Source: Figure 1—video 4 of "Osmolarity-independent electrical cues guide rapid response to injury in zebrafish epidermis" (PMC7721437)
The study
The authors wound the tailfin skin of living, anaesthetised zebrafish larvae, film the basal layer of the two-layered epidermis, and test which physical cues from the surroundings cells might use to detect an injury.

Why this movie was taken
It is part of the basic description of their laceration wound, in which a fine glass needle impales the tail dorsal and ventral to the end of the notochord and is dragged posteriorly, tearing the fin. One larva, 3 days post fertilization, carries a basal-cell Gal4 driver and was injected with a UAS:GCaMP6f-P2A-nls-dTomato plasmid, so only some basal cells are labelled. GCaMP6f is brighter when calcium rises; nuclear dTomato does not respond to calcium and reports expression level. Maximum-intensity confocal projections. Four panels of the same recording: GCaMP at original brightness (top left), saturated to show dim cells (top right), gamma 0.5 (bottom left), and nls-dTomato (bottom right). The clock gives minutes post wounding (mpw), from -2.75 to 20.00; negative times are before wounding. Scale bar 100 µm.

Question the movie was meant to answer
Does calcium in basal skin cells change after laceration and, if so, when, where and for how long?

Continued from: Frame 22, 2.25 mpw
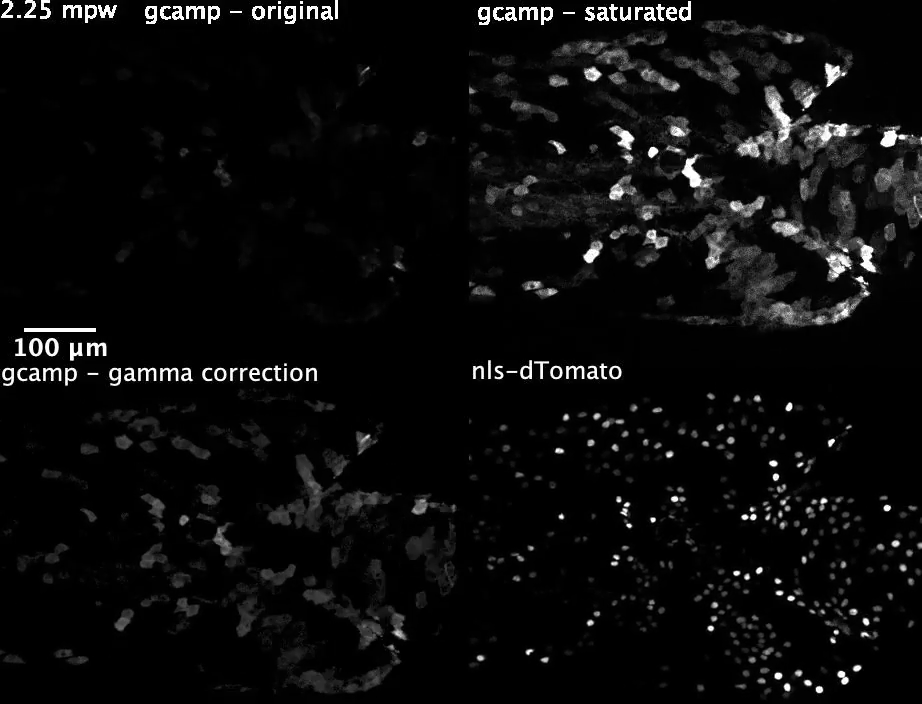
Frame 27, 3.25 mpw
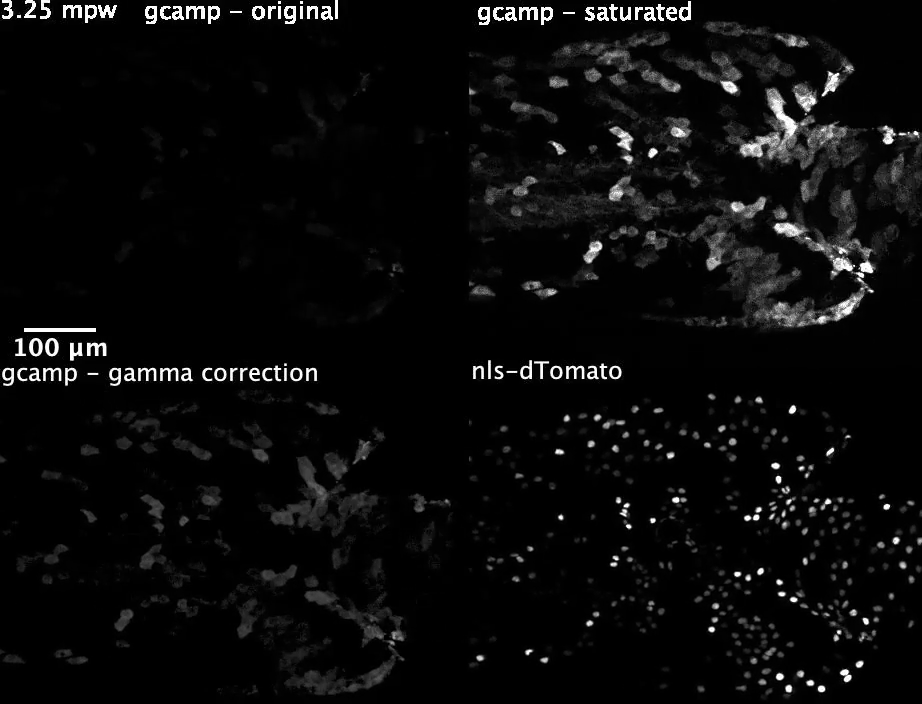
The main calcium response is over in the posterior fin, the pulses have become rare and isolated, and the cells keep moving toward the tear. The strong responders on the posterior side of the ring near the notochord's end collapse within 15 seconds, and the ring stays quiet afterwards, again pointing to short store release. One cell close by and one near the ventral side of the trunk flash briefly at 2.50 mpw; a dorsal-fin cell brightens at 3.25 mpw. The triggering signal is probably waning, or the stores are becoming refractory.

Many flap cells dip below their pre-wound GCaMP level, to about 0.7–0.8 of it, while dTomato does not fall. Calcium may overshoot downward as pumps outrun influx, but thinning of stretched cells or loss of sensor could look the same.

Nuclei in the dorsal and ventral fin advance a further 3–4 µm, and elongated cells now radiate from the dorsal gap's inner end, as expected of cells crawling into a narrow opening.

Cells bordering the tear behave differently. At the flap's dorsal corner a bright cell shrinks into smaller pieces beside beaded material, and bright fragments also appear at the ventral corner. Some of these cells are probably blebbing or dying, so their persistent signal may reflect damage more than regulated signalling.

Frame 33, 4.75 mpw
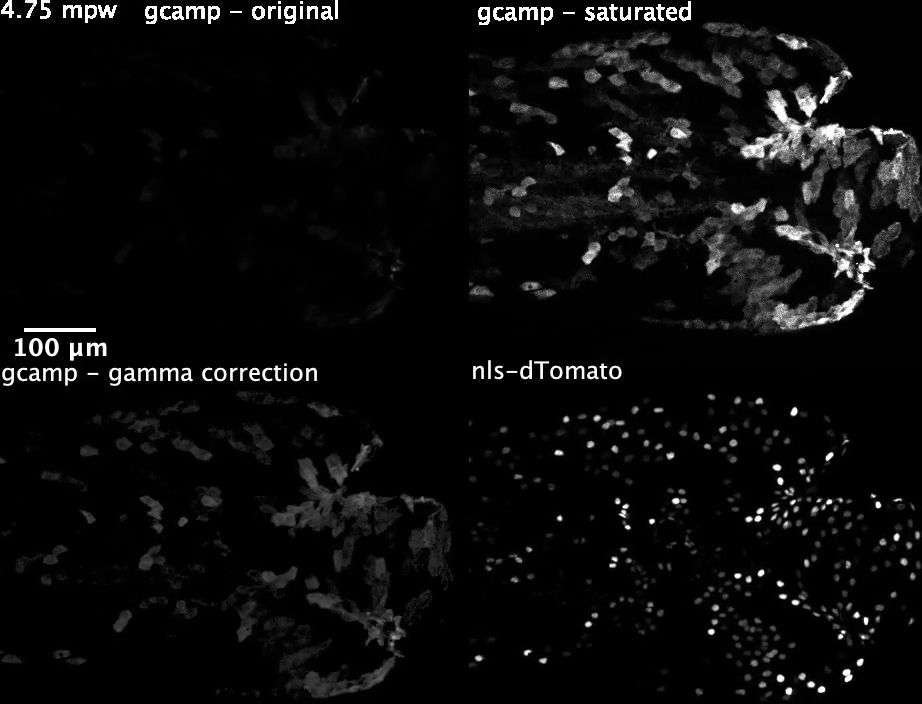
Calcium pulses have nearly ceased, but GCaMP in the torn flap starts a slow second rise. One ventral-fin cell fires at 3.50 mpw and a small cell over the posterior trunk at 4.00 mpw, both falling within 15–30 seconds, the same brief kinetics as before. Otherwise trunk and anterior fin cells hold steady, so pumps have probably restored near-resting calcium there.

The flap brightens gradually and together, from slightly below its pre-wound level to about 1.3 times it, beginning by about 3.5 mpw. The same dTomato nuclei stay in view with unchanged brightness, so refocusing does not explain it. Modest renewed calcium entry could, and so could cells becoming shorter and thicker as they crowd. At the flap's edge, nuclei flatten into thin arcs, which suggests the margin is curling over.

Movement toward the tear is slowing to 2–3 µm per minute. Since the tear, fin nuclei have moved a median of 15 µm, and dorsal-fin nuclei about 22 µm, against 3 µm over the posterior trunk. At the flap's ventral corner, compact, rounded bright cells give way to a cluster of angular, pointed ones. This suggests tension or protrusion, and not all the bright pieces at that corner need be dying cells.

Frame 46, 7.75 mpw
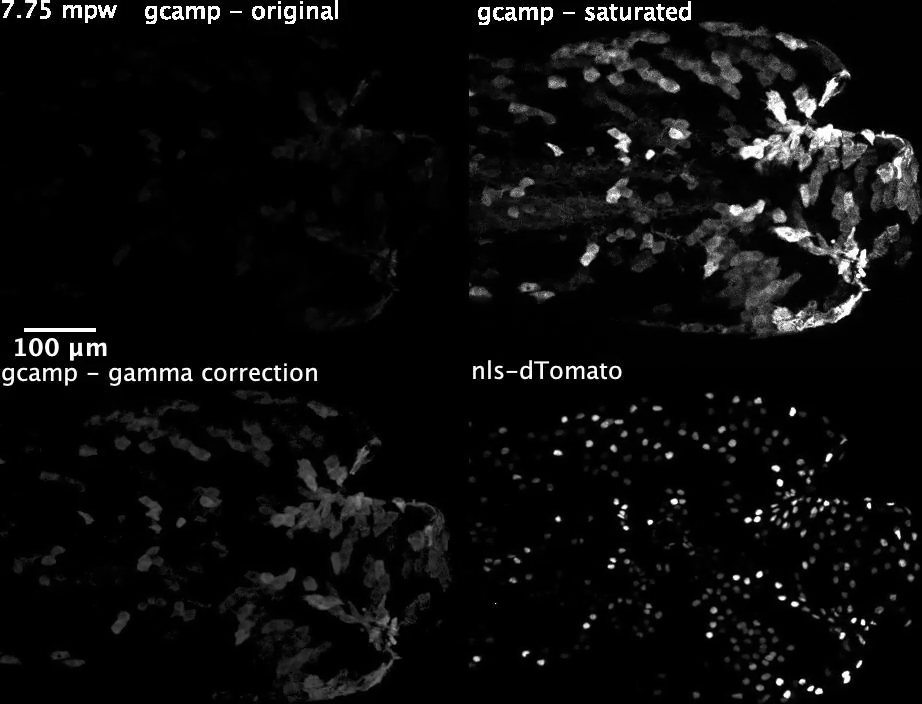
The basal sheet has largely stopped moving, while GCaMP in the torn flap climbs to a plateau. Fin nuclei shift only 2–3 µm over these three minutes, less than 1 µm per minute, so the movement toward the tear was a burst of about five minutes. Trunk and anterior fin cells keep their relative brightness; a single dorsal-fin cell near the margin flashes at 6.50 mpw and is quiet again 15 seconds later. Calcium stores can therefore still discharge in rare cells well after the main response.

Flap cells reach about 1.6 times their pre-wound GCaMP level, most of the climb being complete by 5.75 mpw, with no matching change in nuclear dTomato. Because it is smooth and lasts minutes, it differs from the earlier brief pulses. A modest sustained calcium elevation is possible, but crowded, thickened or folded cells would also raise the cytoplasmic signal; flattened nuclei along the rounding flap margin support folding there.

At the flap's ventral corner, the star-like cluster of pointed cells draws into a narrower, more elongated group. Contractile actomyosin or crawling could produce this, but passive settling of torn tissue is also possible. Cells along the ventral remnant stay bright but become patchier, perhaps from rearrangement or damage.

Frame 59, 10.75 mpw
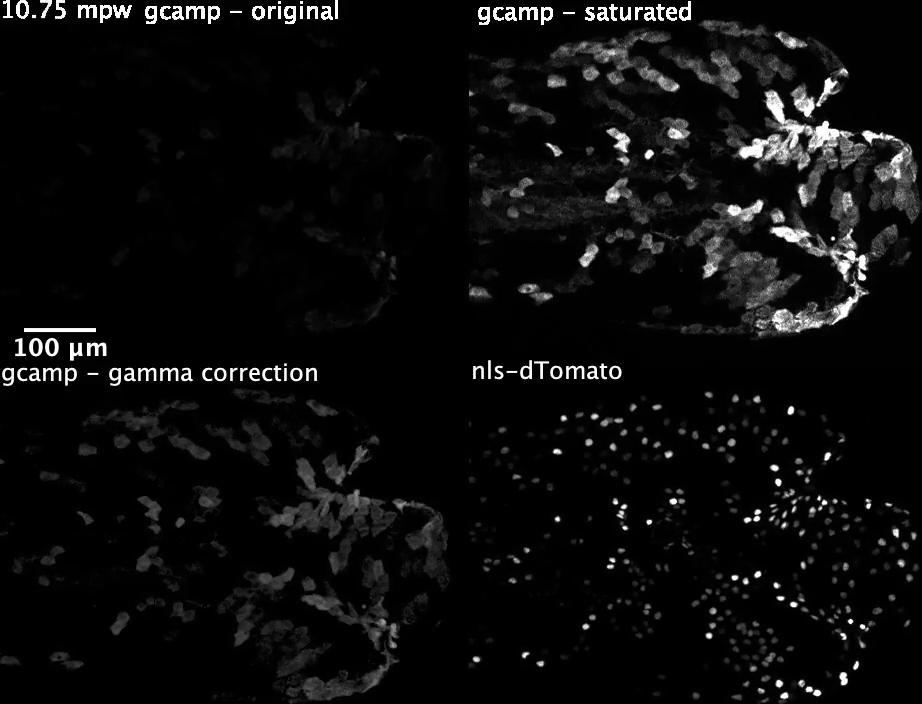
Calcium stays settled in the labelled trunk and anterior fin basal cells, and no clear pulse appears there over these three minutes. Their stable ranking and largely stationary dTomato nuclei fit restored calcium balance, without broad migration toward the tear.

Change is now confined to damaged tissue. At the flap's ventral corner, the narrow, pointed group gives way to several compact, rounded bright bodies early in the interval, and these persist. A rounded bright body also becomes prominent at the dorsal corner by about 9.50 mpw. Cells there are probably rounding up, blebbing or being extruded, with calcium perhaps high because their membranes leak; loss of volume could also concentrate GCaMP. This shifts my reading of that corner back toward damage and away from organised contraction or crawling, although pulling by neighbours could contribute.

Along the ventral remnant, cells become chunkier but stay bright. The isolated cell beyond the ventral corner broadens, perhaps spreading or swelling, though a change of tilt could look similar.

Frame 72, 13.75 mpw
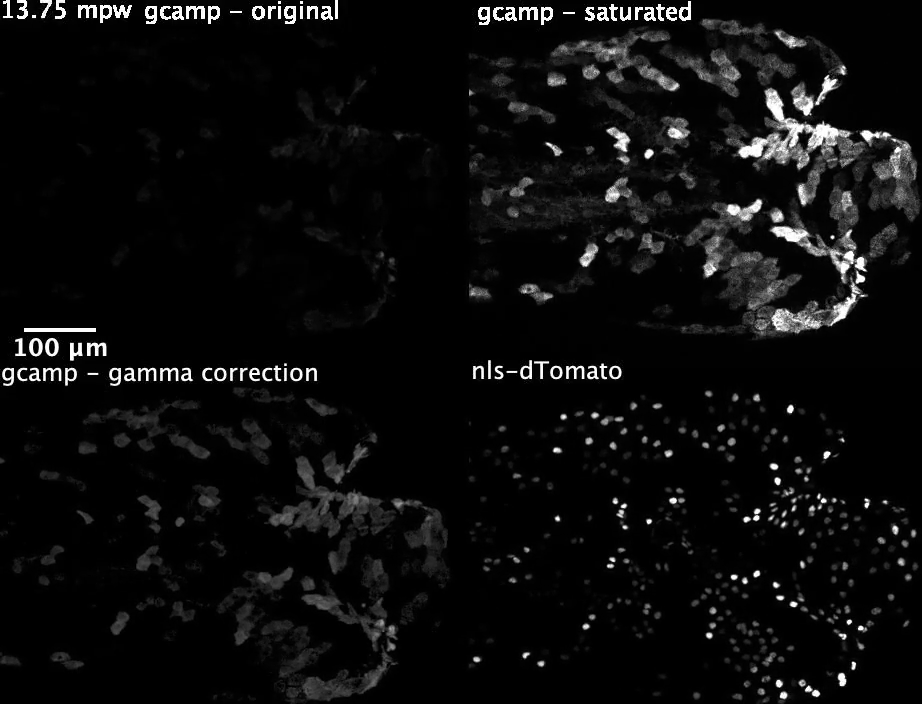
Calcium in the labelled trunk and anterior fin cells stays settled: no clear pulse fires over these three minutes, and GCaMP keeps the same cell-to-cell ranking while dTomato nuclei hold position. The widespread response therefore appears to be over within minutes, although the tear remains open. Loss of the trigger or desensitised receptors could explain this, and the movie cannot distinguish them. Flap cells hold their raised plateau, roughly one and a half times the pre-wound level, without renewed climbing.

The torn tissue still changes slowly in shape. Along the flap's dorsal edge, the thin, beaded strand of cells gathers into a more compact rim with a bright clump partway toward the tip. Overall GCaMP along this edge does not increase, so cells are bunching or folding there without a new calcium rise. Contraction at the edge could drive this, but passive settling would look similar.

At the ventral corner, the compact bright bodies persist without dispersing, as expected of rounded or damaged cells, though death is not proven. The isolated cell nearby now looks narrower and more slanted, so its earlier broadening was probably a change of tilt and not sustained spreading.

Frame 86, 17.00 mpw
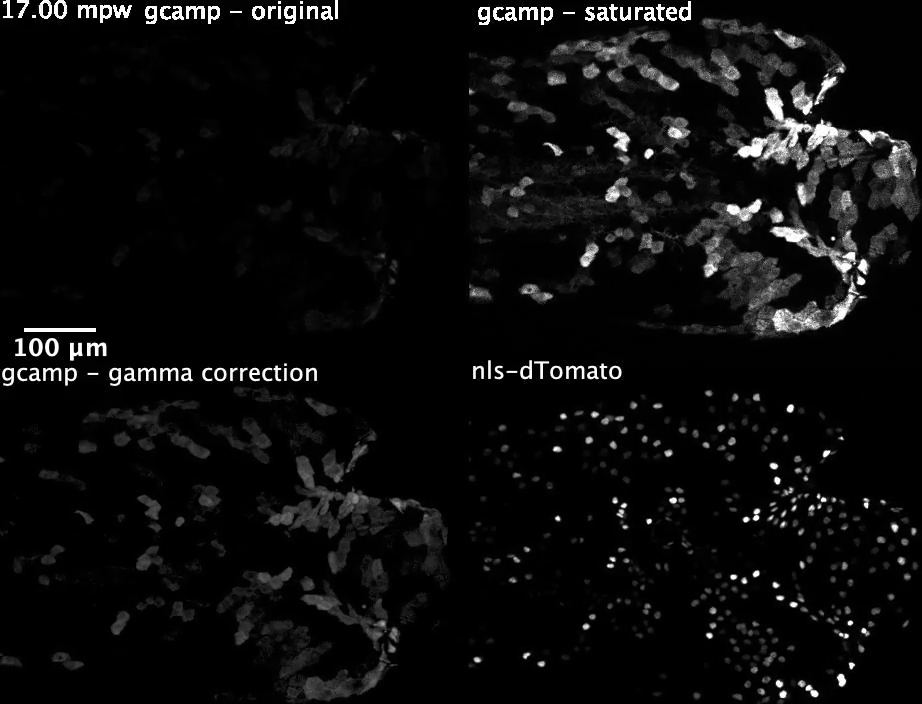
Far from the tear, labelled basal cells remain at settled calcium: no clear pulse appears in the trunk or anterior fin, and both the GCaMP ranking and dTomato nuclei stay put. The open tear therefore still fails to restart a widespread response.

Cells beside the tear continue to reshape. At the flap's ventral corner, the compact bright bodies become wedges with narrow dark gaps, pointing roughly toward a common centre by about 15.5 mpw. Such a pattern could arise if cells are drawn inward by actomyosin, or if torn tissue folds and puckers. It weakens my earlier reading of these bodies mainly as rounded, damaged cells, although some may still be dying. At the dorsal edge, the bright clump toward the tip also becomes more triangular.

The two torn sides differ in signal. GCaMP at the ventral corner declines slowly together with dTomato, which suggests loss of cells or cytoplasm more than calcium clearance. The ventral remnant instead holds its GCaMP level, so its cells have not returned to their earlier dimness; lingering calcium entry or thickened, crowded cells could keep it there.

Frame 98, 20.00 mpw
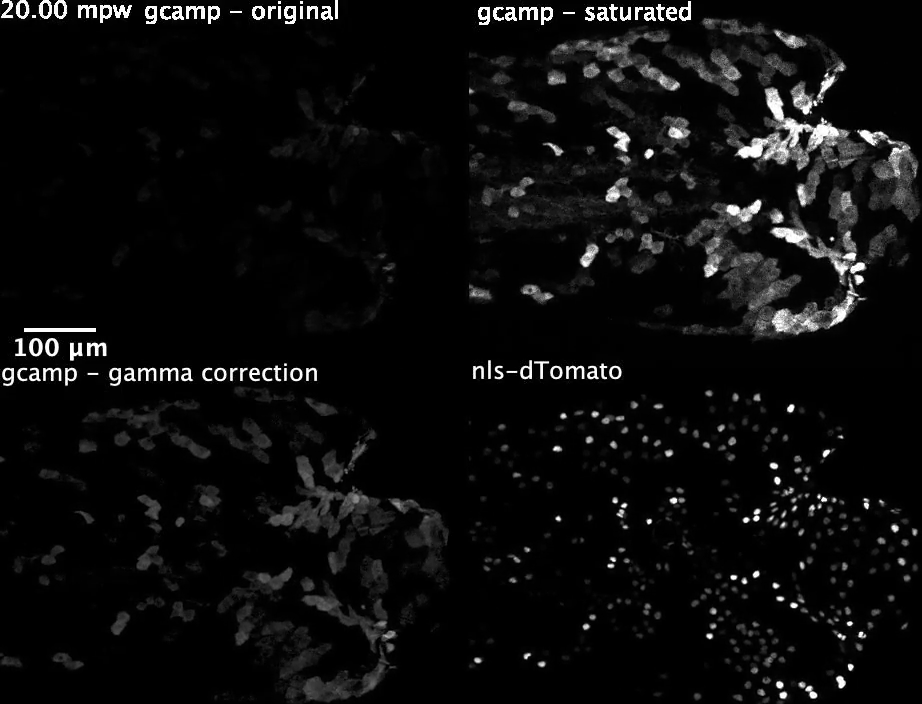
Basal cells away from the tear end the recording at settled calcium: no clear pulse fires in the trunk or anterior fin, and their dTomato nuclei stay in place. In this larva, laceration raised calcium within one 15-second interval in the posterior fin, then more weakly and progressively over the posterior trunk. Most cells were back near baseline by about 2–2.5 mpw, with brief pulses on the way. Flap cells still sit at about one and a half times their pre-wound GCaMP level, the remnant of a slow rise that began by about 3.5 mpw.

Damaged tissue is still changing. At the flap's ventral corner, one of the compact bright bodies swings round while the others stay apart, so the rosette-like arrangement did not last; transient puckering, or cells rounding up or detaching, now fits better than sustained inward contraction. At the torn end of the dorsal remnant, bright material breaks into small beads, probably blebs or fragments of dying cells, although death is not labelled. The ventral remnant keeps its brightness to the end. GCaMP alone cannot separate lingering calcium from bunched cytoplasm in these cells.

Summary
Basal skin cells normally keep cytosolic calcium low. From -2.75 to -0.25 mpw they were steady and still. By 0.00 mpw, laceration had raised GCaMP roughly 6–12-fold across the posterior fin, including cells tens of micrometres from the tear. A weaker rise, about twofold, then spread anteriorly over the posterior trunk and adjoining fin at 1–2 µm per second at first and more slowly later, reaching about 150 µm beyond its first border by 1.75 mpw. Clearance, probably by membrane and ER pumps, had begun in some flap cells by 0.25 mpw and returned most posterior cells to baseline or below by 2–2.5 mpw. Scattered cells, some already cleared, fired 15–30 second pulses, probably from ER stores; these were common until about 2.5 mpw, rare to 4 mpw, with one at 6.50 mpw.

Cells moved as well as signalled. Fin nuclei converged on the tear at up to 5–8 µm per minute, clearly by 1.0 mpw and nearly finished by 5 mpw, with a median travel of 15 µm relative to the trunk (22 µm in the dorsal fin). Cells elongated toward the torn corners. In the same study's actin recordings basal cells crawl with lamellipodia, and the sheet moves little in isotonic salt medium, so crawling probably dominates, with some recoil. Some edge cells fragmented. From about 3.5 mpw GCaMP in the flap rose slowly to about 1.6 times baseline and stayed near there.

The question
Yes, calcium changes, and the movie answers this clearly for this larva. Baseline frames (-2.75, -0.25) against 0.00 mpw show the onset within one 15-second interval, while nls-dTomato changes little. Frames 0.00–2.25 show where: strongest in the posterior fin, then a delayed, fading front over the posterior trunk; most cells in the most anterior part of the view never responded. Frames 0.25–4.75 show how long: most of the rise is gone within about two minutes, with rarer pulses for a few minutes more.

Duration in the torn flap is only partly answered. Its later slow rise occurs without a dTomato change, but crowding, folding and damage confound GCaMP there. Mosaic labelling, 15-second sampling and one larva limit the map. The cause is not tested.

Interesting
1. Ventral cells cleared by 0.75 mpw fired again by 1.25 mpw, and about a fifth of posterior cells showed such a second rise. I am confident of the re-firing, less so of its source, though thapsigargin stops oscillations in cut larval fins [PMC8032883]. Faster imaging with IP3-receptor or ATP-receptor block would test it.

2. The anterior response came late, weakly and in order of distance, more slowly than the gap-junction wave of wounded Drosophila epidermis [PMC3629559], and ended with a ring of cells lighting up at 2.00 mpw around what is probably a neuromast. A diluting extracellular messenger such as ATP would fit. Confidence is high for the order, low for the cause. An extracellular ATP sensor, gap-junction block and a neuromast marker would help.

3. Movement toward the tear began while calcium was still elevated and continued for two to three minutes after it fell. Calcium may start the movement but is not needed at a high level to sustain it; alternatively an osmotic cue drives both. Removing the osmotic gradient is known to inhibit basal cell migration after mechanical injury [PMC11361710]. Tracking cells while buffering calcium, or blocking Arp2/3, in normal and isotonic medium would separate these.

